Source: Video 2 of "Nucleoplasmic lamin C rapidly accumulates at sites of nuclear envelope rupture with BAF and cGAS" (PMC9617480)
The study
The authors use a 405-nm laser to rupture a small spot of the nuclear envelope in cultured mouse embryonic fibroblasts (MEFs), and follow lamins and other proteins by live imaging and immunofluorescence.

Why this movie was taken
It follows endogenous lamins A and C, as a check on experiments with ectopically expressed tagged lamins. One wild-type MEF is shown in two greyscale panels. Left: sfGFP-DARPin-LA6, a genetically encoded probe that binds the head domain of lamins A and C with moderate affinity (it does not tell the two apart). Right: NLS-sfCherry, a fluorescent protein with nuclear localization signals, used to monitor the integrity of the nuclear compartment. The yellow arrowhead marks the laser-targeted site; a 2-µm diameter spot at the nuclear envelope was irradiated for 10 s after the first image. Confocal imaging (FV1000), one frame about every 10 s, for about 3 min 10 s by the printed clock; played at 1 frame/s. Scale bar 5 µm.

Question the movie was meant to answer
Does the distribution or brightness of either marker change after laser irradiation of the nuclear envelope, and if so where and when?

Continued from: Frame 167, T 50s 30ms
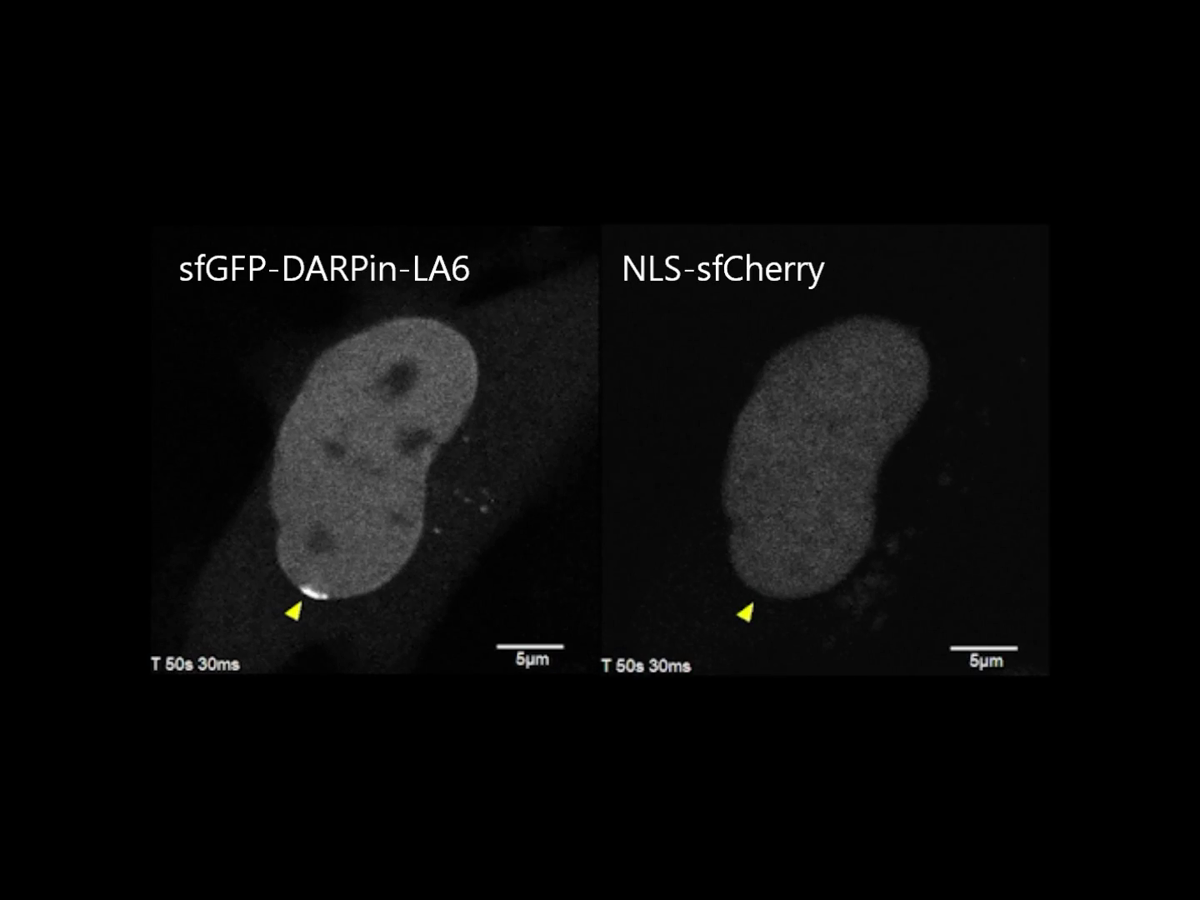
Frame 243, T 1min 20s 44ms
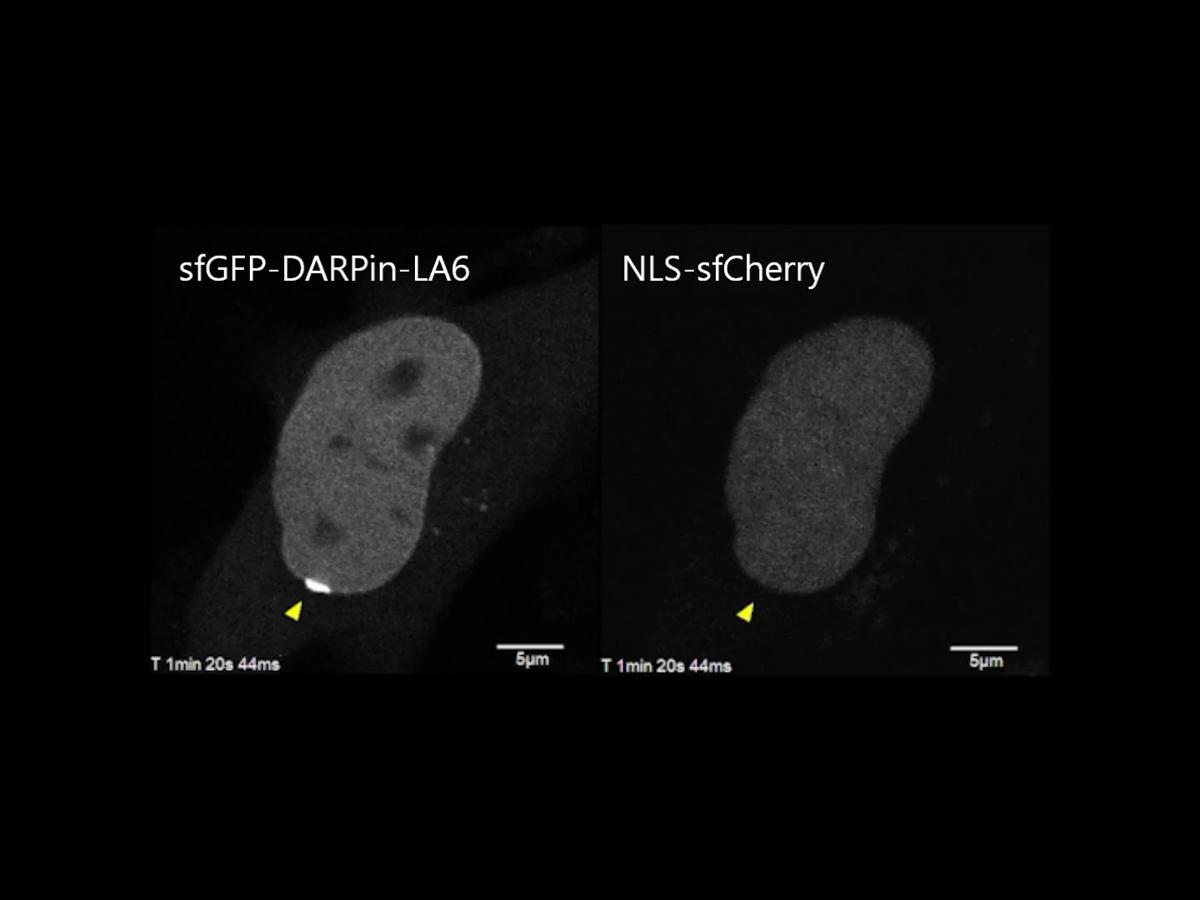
Lamins A/C are still being added to the damaged envelope over these 30 s, making the patch denser and thicker without lengthening it much beyond the irradiated 2 µm. Such a fixed footprint suggests binding sites that exist only where the envelope was opened. In other ruptures, cytosolic BAF binds the exposed chromatin, and A-type lamin recruitment depends on BAF (PMC8909658), so BAF is a plausible anchor, though it is not labelled here. The core of the patch now saturates this display, but its unsaturated edge is expanding more slowly than between 30 and 50 s, so loading is probably slowing.

Nucleoplasmic probe has dimmed slightly and evenly, as expected if a mobile pool feeds the patch, but leakage or imaging bleach would look the same.

NLS-sfCherry has fallen about 7% in the nucleus, and its faint cytoplasmic haze beside the damaged pole has strengthened further. Nuclear protein is thus still leaking out, so the lamin patch is evidently not enough to restore retention. That makes sense: lamin filaments form a meshwork, whereas sealing the hole requires membrane. The nucleus has otherwise only shifted slightly, with no marked collapse.

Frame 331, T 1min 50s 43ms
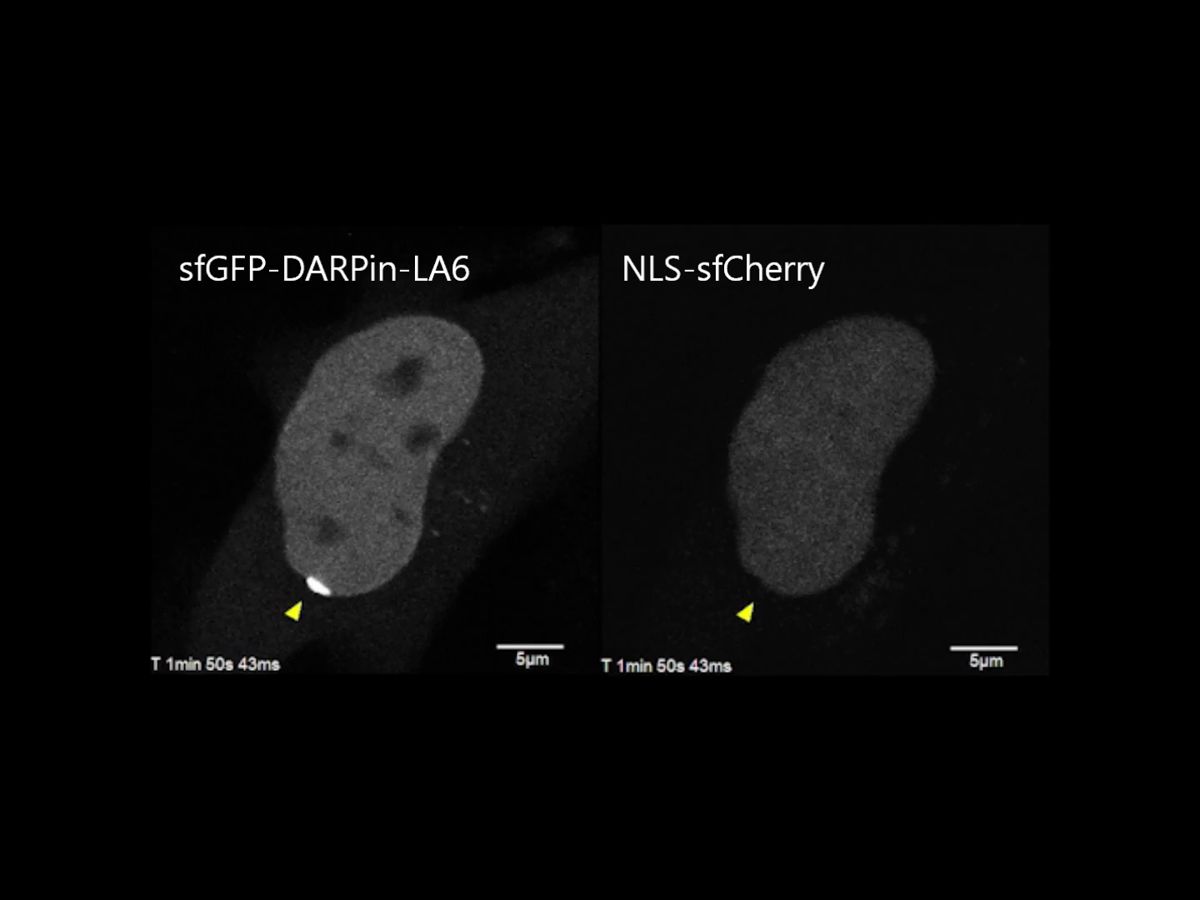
Lamins A/C stay concentrated at the damaged envelope, but the patch has stopped changing conspicuously. Over these 30 s the DARPin signal keeps its roughly 2 µm footprint and thickens at most slightly. The binding sites may be filling, or the mobile supply running down, but display saturation could hide continued accumulation. The patch's persistence shows that the enrichment is more than a brief burst, although individual lamins could still be exchanging within it.

NLS-sfCherry keeps falling in the nucleus, by about 7% over these 30 s, and does not recover. Its faint haze in the cytoplasm beside the damaged pole has stopped rising. Leakage may therefore have slowed enough to be matched by spread through the cytoplasm, re-import and bleaching, but the haze alone does not settle whether the hole is closing. Imaging bleach probably explains part of the nuclear fall: an unirradiated neighbour in a companion movie of the study dimmed by about 5% over the same interval.

The nuclear edge beside the patch has flattened, tilting the patch with it, while the neighbouring flank indentation has broadened without deepening. Cytoskeletal pulling or ordinary local reshaping could do this. The patch moves with the edge, consistent with attachment to the envelope or underlying chromatin.

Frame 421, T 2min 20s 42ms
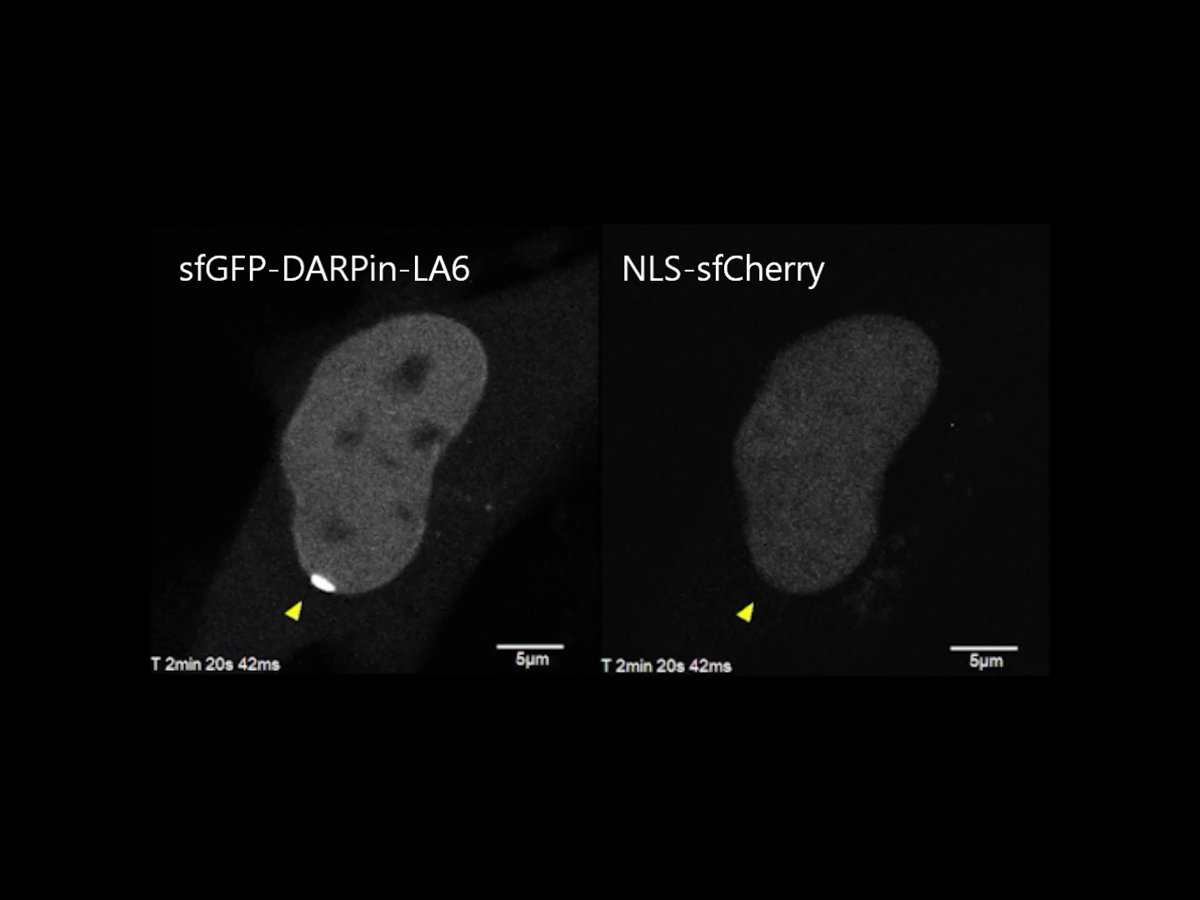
Lamins A/C remain held at the damaged envelope about two minutes after the laser hit, and the nucleus has still not regained its soluble contents. The DARPin patch keeps its roughly 2 µm footprint and is perhaps slightly plumper, although saturation still hides any change in its brightest part. The rim beside it shows no obvious thinning or gap, so the patch is probably not built by stripping neighbouring lamina, though a small loss would be hard to see.

NLS-sfCherry is even in the nucleus and about 8% dimmer than 30 s ago, so import has not visibly outpaced loss. The haze it formed in the cytoplasm beside the wound has now begun to fade, which suggests that escape no longer keeps up with spreading, re-import and bleaching there. A shrinking hole would fit, but is not proved. In other MEFs ruptured by compression, about half the nuclear signal returned by roughly 4 min (PMC11645434), so no recovery need be visible yet.

The nucleus has shifted slightly and its flank indentation has deepened a little, while the envelope around the patch has rounded out. Its cross-section is about 6% smaller than before the laser, so slight volume loss is possible, though tilt or a small focal change would look the same. The patch stays in line with the moving edge throughout.

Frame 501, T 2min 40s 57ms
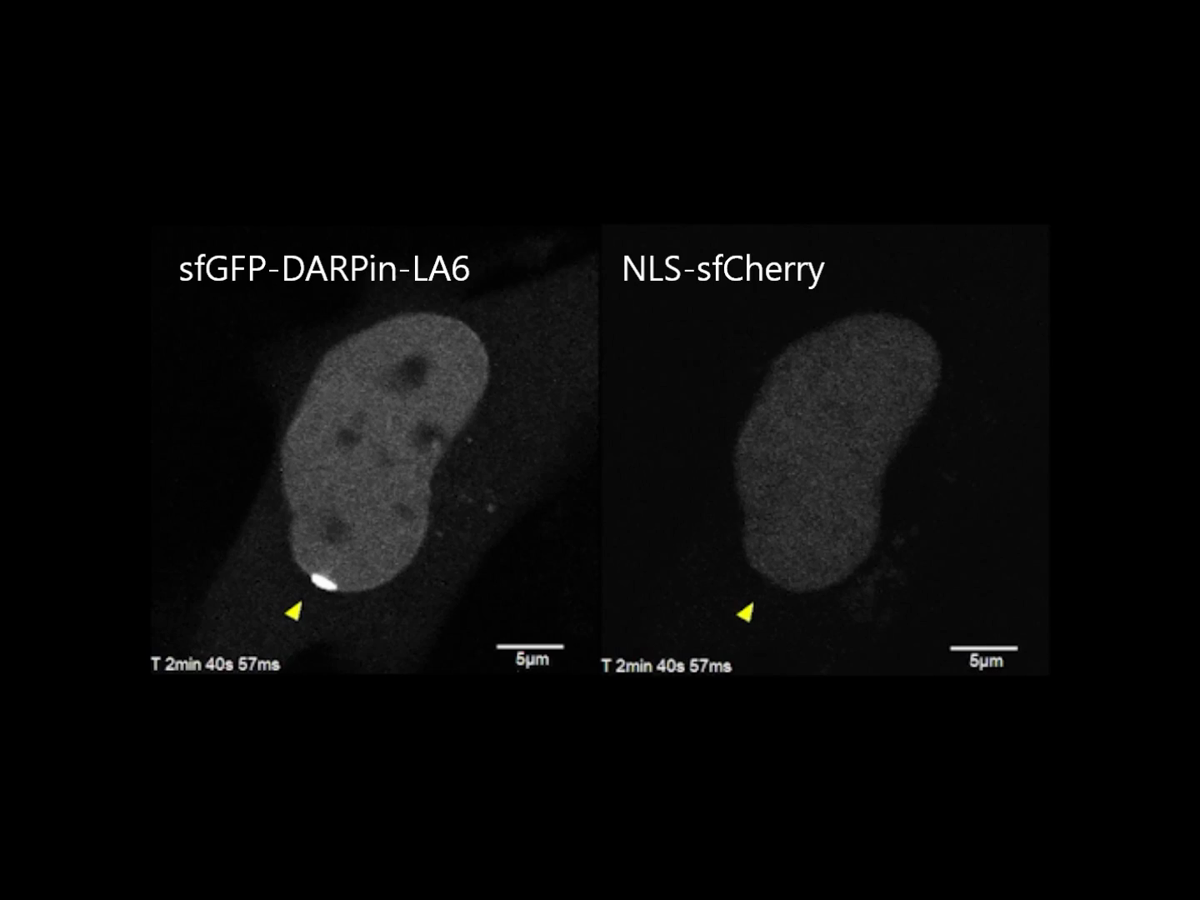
Lamins A/C remain locked onto the damaged envelope, while the nucleus shows no sign of regaining its soluble proteins. The DARPin patch keeps almost the same size and stays aligned with the envelope through two more exposures, so its visible expansion has essentially ended. Saturation still prevents telling filled binding sites from slow continued loading. The patch stays fixed while the nucleoplasmic probe hardly changes, so any remaining uptake from the mobile pool is too small to see here.

NLS-sfCherry has dimmed slightly again, by about 3 to 4%, evenly through the nucleus, and its cytoplasmic haze beside the wound is a little fainter too. A slow leak may continue, although imaging bleach of sfCherry could give much of so small a drop, and a fading haze argues that escape is now well below its earlier rate.

The nucleus bends a little more, its damaged end broadening as the opposite flank's concavity deepens. Such reshaping with no further shrinkage over these 20 s suggests cytoskeletal forces or ordinary movement rather than collapse through the wound.

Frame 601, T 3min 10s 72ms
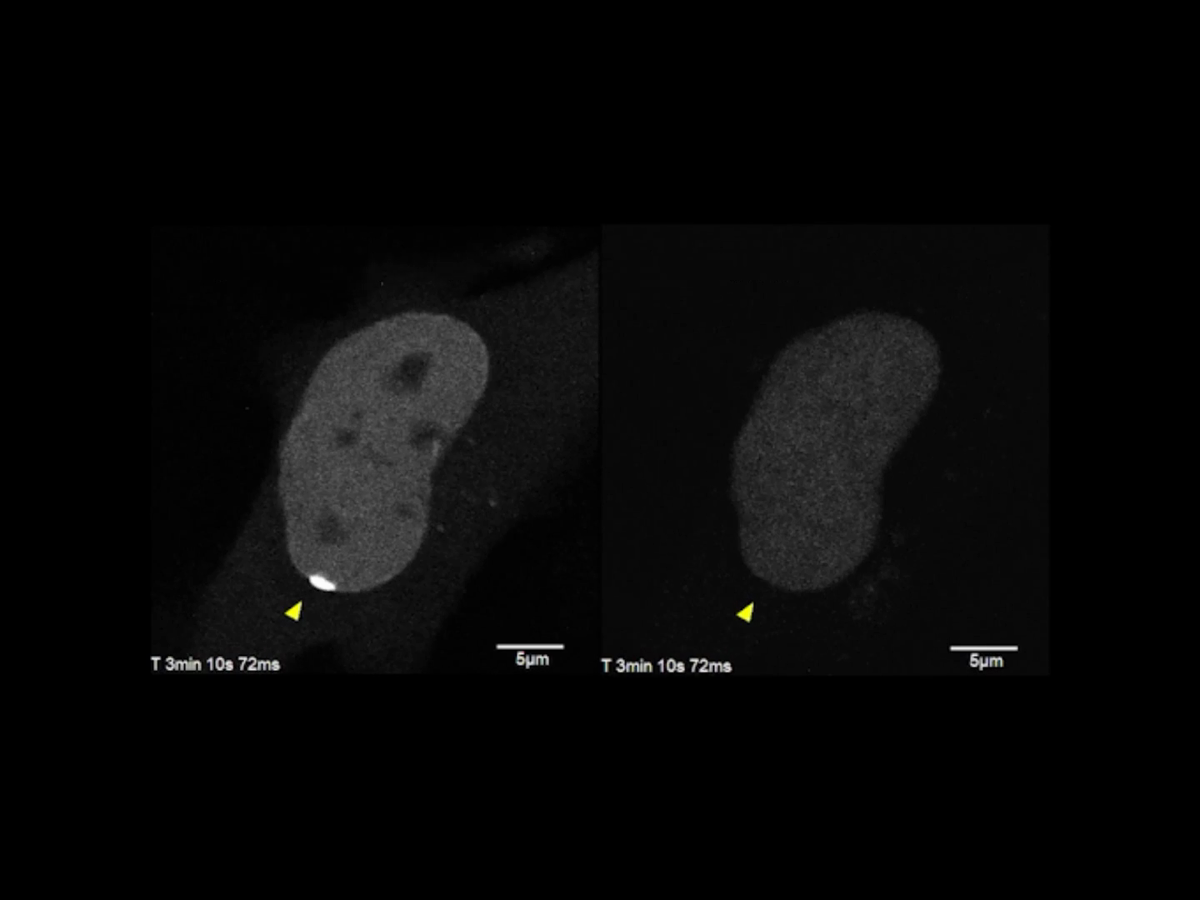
Lamins A/C remain concentrated at the damaged envelope through the end of the movie, about three minutes after irradiation, while the nucleus still lacks most of its NLS-sfCherry. The DARPin patch keeps its roughly 2 µm footprint and follows the slightly shifting edge. Its early rise and later persistence fit rapid recruitment followed by retention, but this movie does not trace its source or the turnover of individual lamins. In other ruptured cells, recruited lamin A is mobile at first and becomes stabilized over about 15 min (PMC8909658).

NLS-sfCherry is even in the nucleus and has fallen about another 6% over these 30 s, to roughly a third of its starting level. Its cytoplasmic haze beside the wound is still above the pre-laser level but no longer growing. Continued slow leakage plus imaging bleach fits both, and a small remaining hole cannot be told from a recent seal that import has not yet had time to exploit.

At the concave flank, a short stretch of envelope shows a faint DARPin streak. It has been visible on and off since the first image after the laser and is no stronger now relative to the nucleoplasm, so it is not a new response. It is far weaker than the patch and NLS-sfCherry shows no local change, so a fold stacking lamina beside a probable nucleolus is likelier than a second rupture.

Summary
The nuclear envelope keeps nuclear and cytoplasmic proteins apart, pore-mediated import fills the nucleus with NLS-sfCherry, and lamins A/C support the inner membrane. Before irradiation (0 s), NLS-sfCherry was confined to the nucleus, and the DARPin probe marked a faint rim plus the nucleoplasm. At 10 s, NLS-sfCherry had dimmed, most near the target, as expected if it drained through a local opening. The DARPin signal had a dark notch there, probably mostly bleached probe. By 20 s the notch had largely refilled and a thin streak at the target outshone the neighbouring rim. The streak grew into a dense patch about 2 µm long, its growth slowed after about 50 s, and it levelled off near 2 min and persisted to 3 min 10 s. Mobile nucleoplasmic lamins, chiefly lamin C according to later work (PMC11645434), probably supplied it. NLS-sfCherry halved by 30 s, became even, then fell steadily to about a third of its starting level without recovering. Meanwhile a faint haze of it appeared in the cytoplasm beside the wound from about 30 s, was strongest from about 1 min 20 s to 2 min, and then partly faded. The nucleus shifted and its cross-section shrank by about 6% at most, without collapsing.

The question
Yes, both markers change. The DARPin signal first drops at the target (10 s), then exceeds the neighbouring rim there from 20 s, rises strongly by 50 s to 1 min 20 s, levels off near 2 min and persists to 3 min 10 s; its nucleoplasmic signal falls. NLS-sfCherry dims throughout the nucleus, initially most near the target (10 s), is nearly even at 20 s and even by 30 s, and keeps falling slowly to the end without a local spot. It also rises faintly in the cytoplasm on the wound side, which makes leakage through the damaged envelope more than an inference. The movie answers where and when clearly, to within its 10 s sampling. It answers the cause only partly: laser and imaging bleach contribute to the losses, and display saturation hides late growth in the core of the patch. This is one cell without an unirradiated control; in a companion movie of lamin C, an unirradiated neighbour lost only about 5% of its NLS-sfCherry in the first 30 s, so imaging alone is unlikely to explain the early loss here. The probe itself cannot separate lamin A from lamin C.

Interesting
First, the lamin A/C patch thickens but barely spreads beyond the irradiated spot. Binding sites may exist only where chromatin is exposed, with cytosolic BAF as a plausible anchor: in a companion movie BAF gathers at the wound before the DARPin signal does, and other work finds lamin recruitment BAF-dependent (PMC8909658). I am confident of the confinement and fairly confident of BAF's role in general, though it is not tested in this cell. Varying the spot size and depleting BAF would test it.

Second, the patch is well established while NLS-sfCherry still leaks, so lamin build-up does not by itself quickly restore nuclear retention. The cytoplasmic haze stops growing as the patch levels off, which could mean that the hole is narrowing, but spreading, re-import and bleaching could also do this; my confidence is low. Longer imaging, unirradiated bleaching controls and a reporter added or activated in the cytoplasm after the laser could separate a leak from slow refilling.

Third, the supply looks nucleoplasmic. In a companion movie of an Lmna-knockout cell, bleaching the nucleoplasmic lamin C first left no visible accumulation at the wound, as expected if the patch is built from that pool rather than from neighbouring lamina. I am fairly confident, although the tagged lamin there is ectopic. Repeating this with tagged endogenous lamin C would test it directly, since bleaching the DARPin would label probe rather than lamin.

